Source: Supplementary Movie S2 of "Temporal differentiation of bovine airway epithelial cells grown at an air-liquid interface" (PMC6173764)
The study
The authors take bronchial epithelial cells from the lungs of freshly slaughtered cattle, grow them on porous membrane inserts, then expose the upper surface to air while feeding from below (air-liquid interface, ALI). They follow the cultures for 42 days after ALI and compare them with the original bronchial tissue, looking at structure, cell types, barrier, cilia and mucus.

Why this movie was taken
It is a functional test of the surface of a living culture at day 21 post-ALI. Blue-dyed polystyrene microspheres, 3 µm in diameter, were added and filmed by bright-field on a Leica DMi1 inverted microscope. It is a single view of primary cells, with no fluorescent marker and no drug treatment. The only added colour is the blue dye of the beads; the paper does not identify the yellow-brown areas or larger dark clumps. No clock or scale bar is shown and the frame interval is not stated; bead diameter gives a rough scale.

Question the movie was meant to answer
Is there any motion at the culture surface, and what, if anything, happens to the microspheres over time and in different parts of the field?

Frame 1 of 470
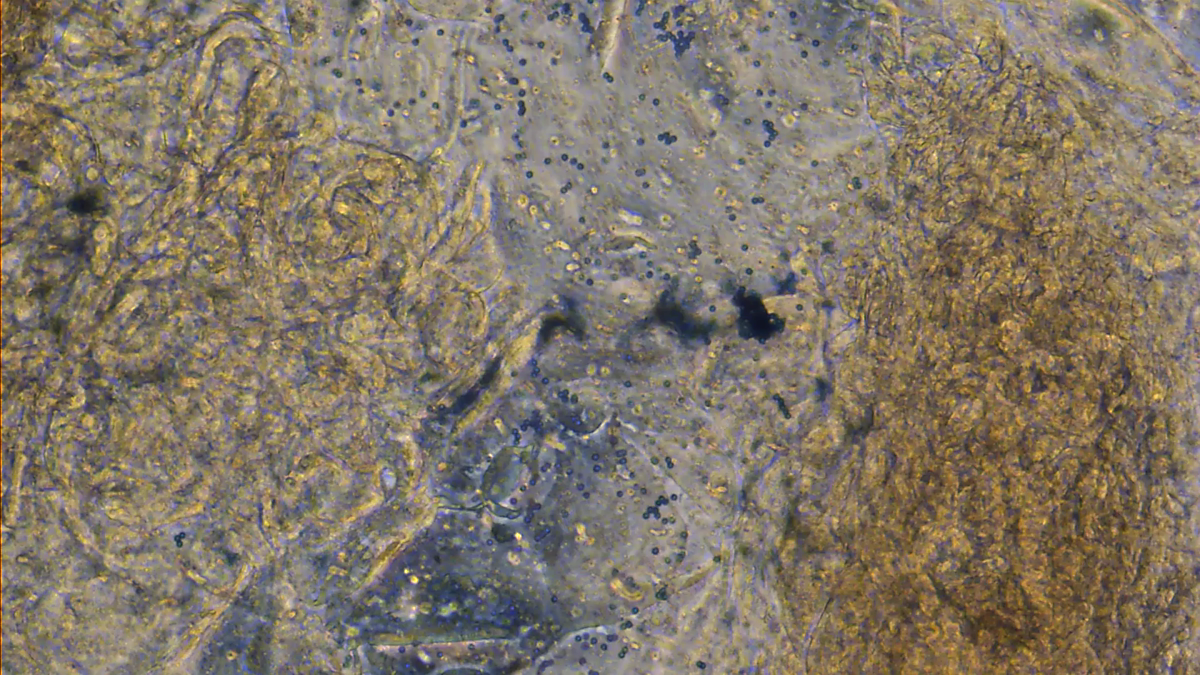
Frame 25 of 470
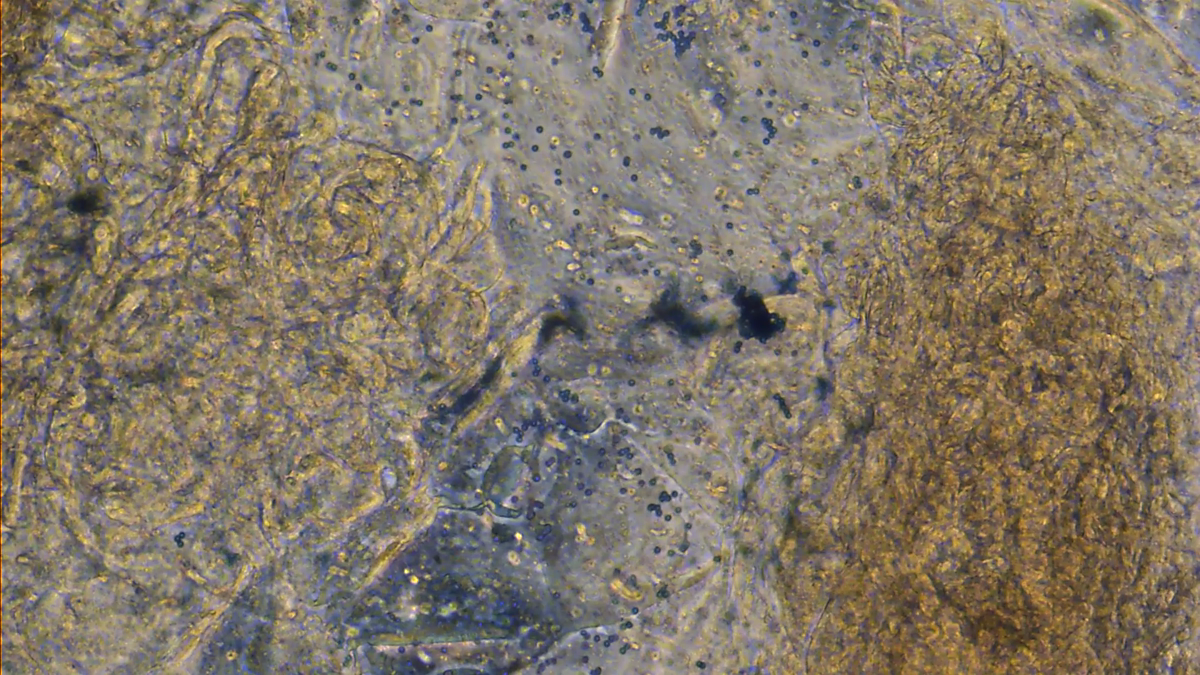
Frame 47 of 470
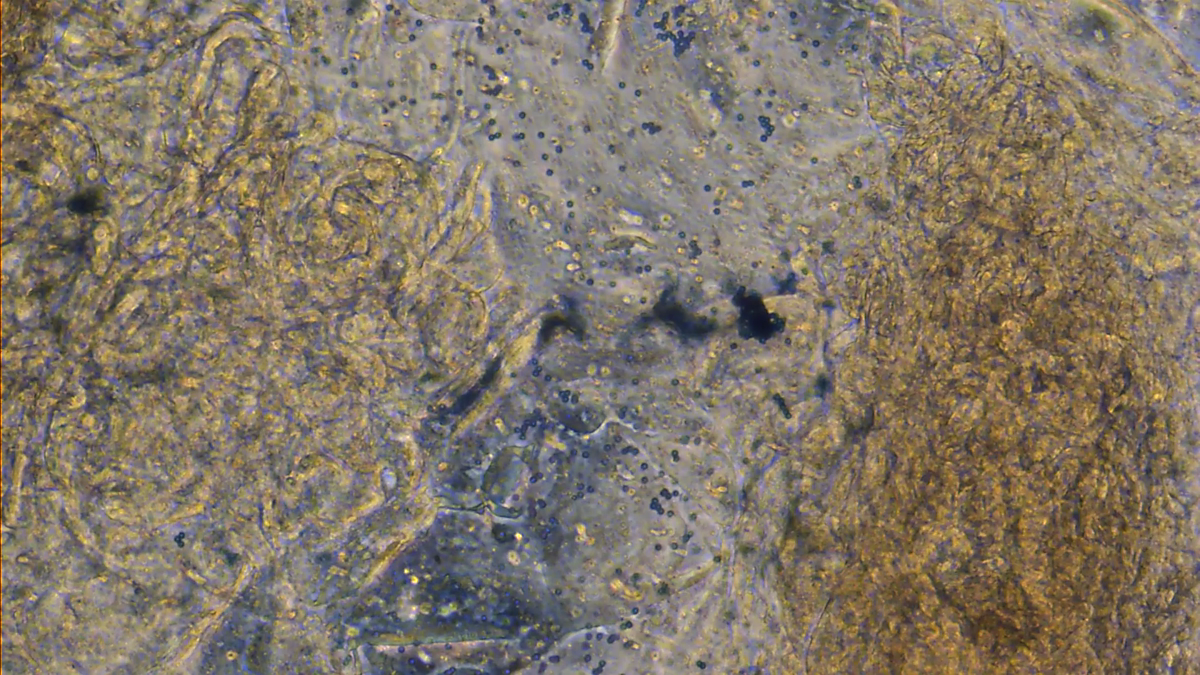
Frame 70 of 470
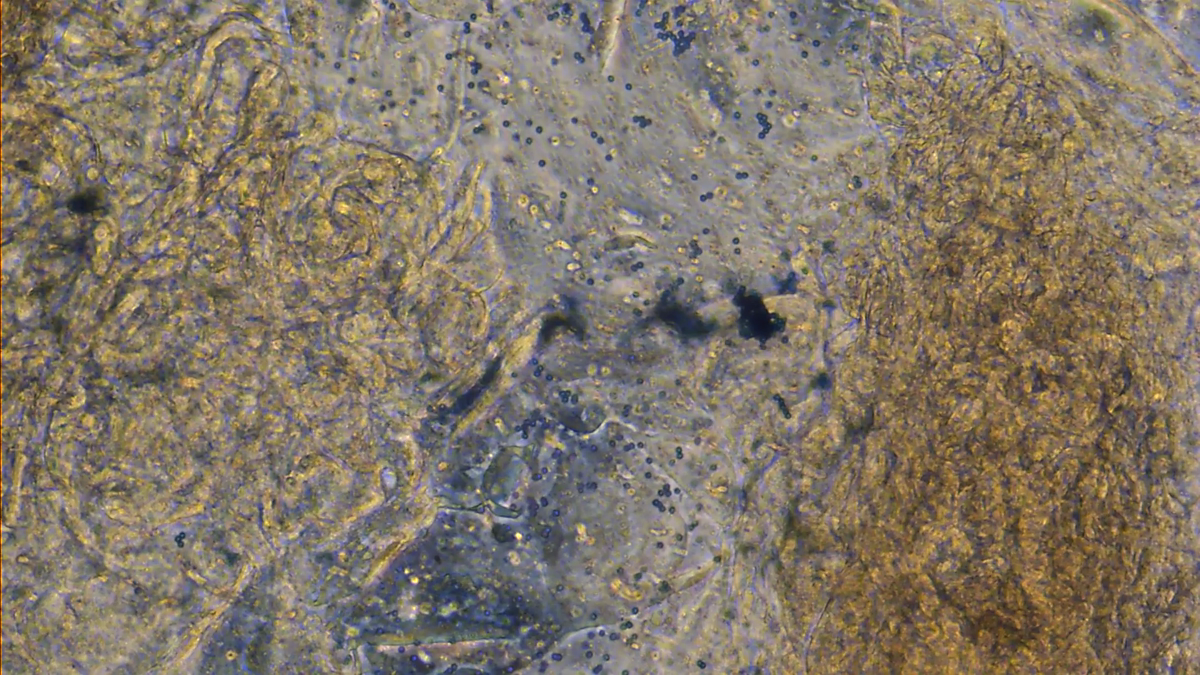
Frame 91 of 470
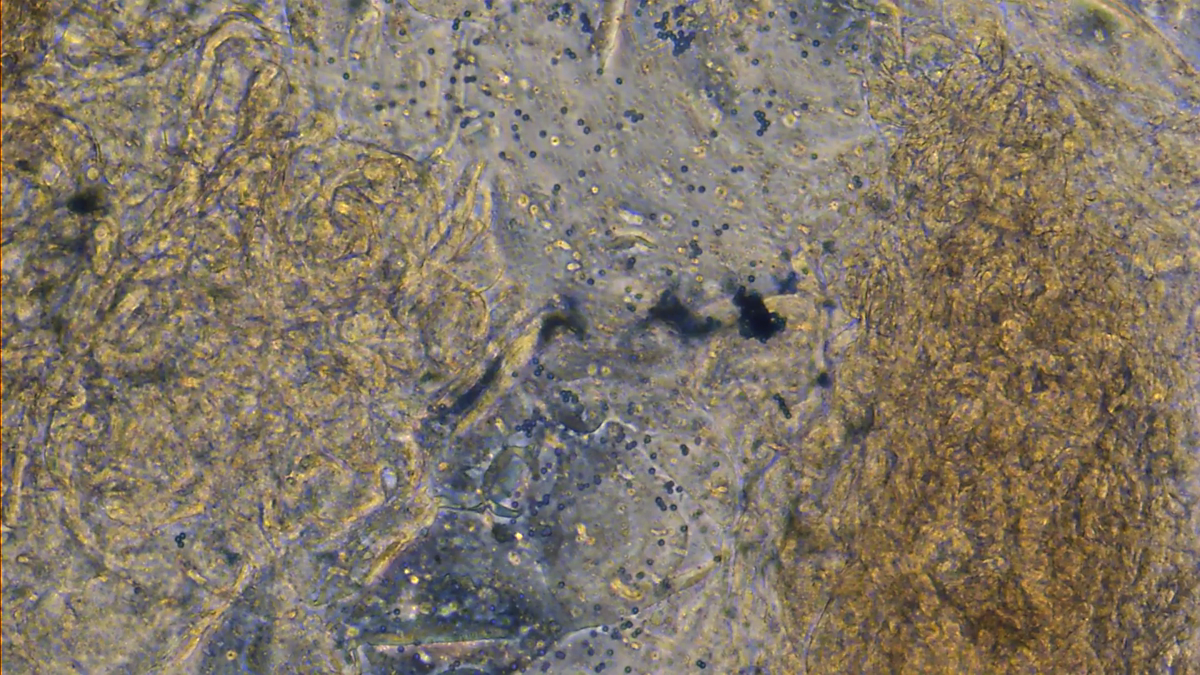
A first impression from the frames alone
One focused, curved stream with slow inflow, fast passage and fanned-out outflow, suggesting a very local pump or a hidden gap. Seen: throughout the movie, separate beads converge slowly from below, accelerate several-fold beside the clump, divide around it, then slow and fan out toward the left-hand folds. Established: diffusion cannot steer separate beads along a shared curved path, and a thin film damps a leftover current quickly. Inference: one small ciliated patch at or beneath the clump may move the fluid of a much wider area. A passive current squeezed between ridges would also accelerate there. The shape of the speed decay and the presence or absence of return flow could separate these.

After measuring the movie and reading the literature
Beads squeeze through narrow gaps beside a clump
In one filmed field of a living cow-airway culture, drifting beads from a wide area funnel past one dark bead clump, speeding up about tenfold, then spread and regather in a second lane; this looks most like steady flow through narrow gaps, but the gaps are not imaged and the movie cannot show what drives it.

What is missing comes first. This is one field in one movie. Ciliary arrest, cilia staining, a height map and fast imaging would be needed to name a cause, and none is available. The other movie has no beads.

The stream itself is real. After aligning the frames I tracked beads through all 470. Beads from a basin over 300 pixels wide converge to a band about 50 wide just below and right of the sharpest clump. Of 70 fragments approaching it, 65 accelerate. All fastest samples lie in one small box. The stream then divides, with 23 crossings to the left and 13 up the right flank, and 32 of 33 leaving fragments slow down.

The first reader's ending needs correcting. Farther on, the outflow narrows and speeds up again: 15 of 17 fragments covering both zones are faster later, by a modest 1.26-fold median. Movement is one way, 718 fragments against 6.

I favour narrow gaps as the cause of the focusing, at about 0.6. Of 25 net crossings of the row of clumps, 24 lie at its right end and none crosses its long left part, although beads just below that part are moving, sideways, toward the throat. Speed times width is broadly steady at many distances. The barrier is inferred, and I drew the crossing line by eye after seeing the tracks.

Several measurements weaken this. Outflow flux exceeds inflow, and values near the throat are higher still. Bead contrast differs between the two sides, so depth may change. Outflow fades more steeply than a simple planar source for most choices of centre. I could not prove that beads vanishing on the left branch re-emerge; timing matched no better than chance, though one passage is suggested by eye.

A pump in an open film should cause return flow, which is absent from view. A pump inside a gap would look like passive squeezing, and aligned cilia over a wide area could also bend a stream. No flicker was found at the throat, while a weak injected oscillation was detectable; this limits only visible beating. Evaporation or similar currents are not excluded; speed fell about 19% (CI 3-34%).

The authors report cilia propelling beads, not this geometry, in the text I read, and Figures 4-7 show no beads. The nearest opened paper shows linear bead streams and swirls with mapped cilia. What remains new is one measured convergent example, of modest interest.

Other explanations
1. One small ciliated pump at the clump (about 0.2, alone or seated in the gap). For: speed peaks there; steep near-throat outflow decay; excess flux near the throat; authors state cilia propel beads. Against: an open-film pump should give return flow, and 6 of 724 fragments oppose; the second acceleration (15 of 17) is unexplained by one focus. No local flicker: bead-free noise 1.64 at the throat v 1.99 left folds and 2.04 brown tissue, while an injected 2-grey-level oscillation raises it to 3.11. That limits only beating visible with this focus, lens, binning and compression. A pump inside a gap is kinematically indistinguishable far away.
2. Non-ciliary driver (evaporation, meniscus, thermal, leftover current) through the same gaps (about 0.15; this concerns the driver and overlaps with the bottleneck reading). For: no arrest control found, no beating resolved, weak decline in speed. Against: a pipetting current should damp quickly in a thin film (established); evaporation and meniscus flow are not excluded.
3. Broad ciliary forcing along curved, aligned cilia without a barrier, as in published streams (about 0.15). For: streams following ciliary orientation are known; also fits the second acceleration. Against: it does not by itself predict crossings at only x 700-820. Cilia are not mapped here.
4. Stage drift, tracking or compression artefact (<0.01).
5. Clump as attractor or sticky sink (<0.03): beads leave and clump area does not grow.

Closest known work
Nearest opened: PMC5799192 (by passages): dilute 1-um beads on washed human bronchial cultures; beads immobile where cilia are lacking, linear streams and swirls elsewhere following ciliary orientation. Same: bead streams over hundreds of um beside still areas. Differs: cilia mapped, no convergence to a throat in the passages read. Left as new: one measured example of convergence, division and second acceleration, without mechanism.
PMC7616087 (by passages): Xenopus multiciliated cells as local forces; one source decays fast, distant cells sustain flow. No constriction.
PMC12779159 (by passages): simulated ciliary clusters give swirls; no bottleneck.
PMC5510807 (by passages): bead speed depends strongly on distance from the ciliated edge, a caveat because depth is unknown here.
PMC13229090 (search abstract only): model of cilia-driven flow in confined ducts; not opened.
PMC6173764: source paper, opened by passages.

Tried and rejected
A check failed (memory). Temporal spectra for beating: high-frequency peaks form horizontal bands across all tissue, so camera, vibration or codec, not a local beat. Bead-free flicker: no hot spot at the throat; injection control worked. Power-law exponents as pump-versus-gap test: depend on centre and radius, not decisive. Apparent fall of near-throat inflow speed by fifths (2.66 to 0.56): not reproduced after location normalisation (-19%), so probably a sampling effect. Timed link between left-branch disappearance and re-emergence: no better than shuffled. Eight literature searches: no convergent throat found in titles or abstracts.

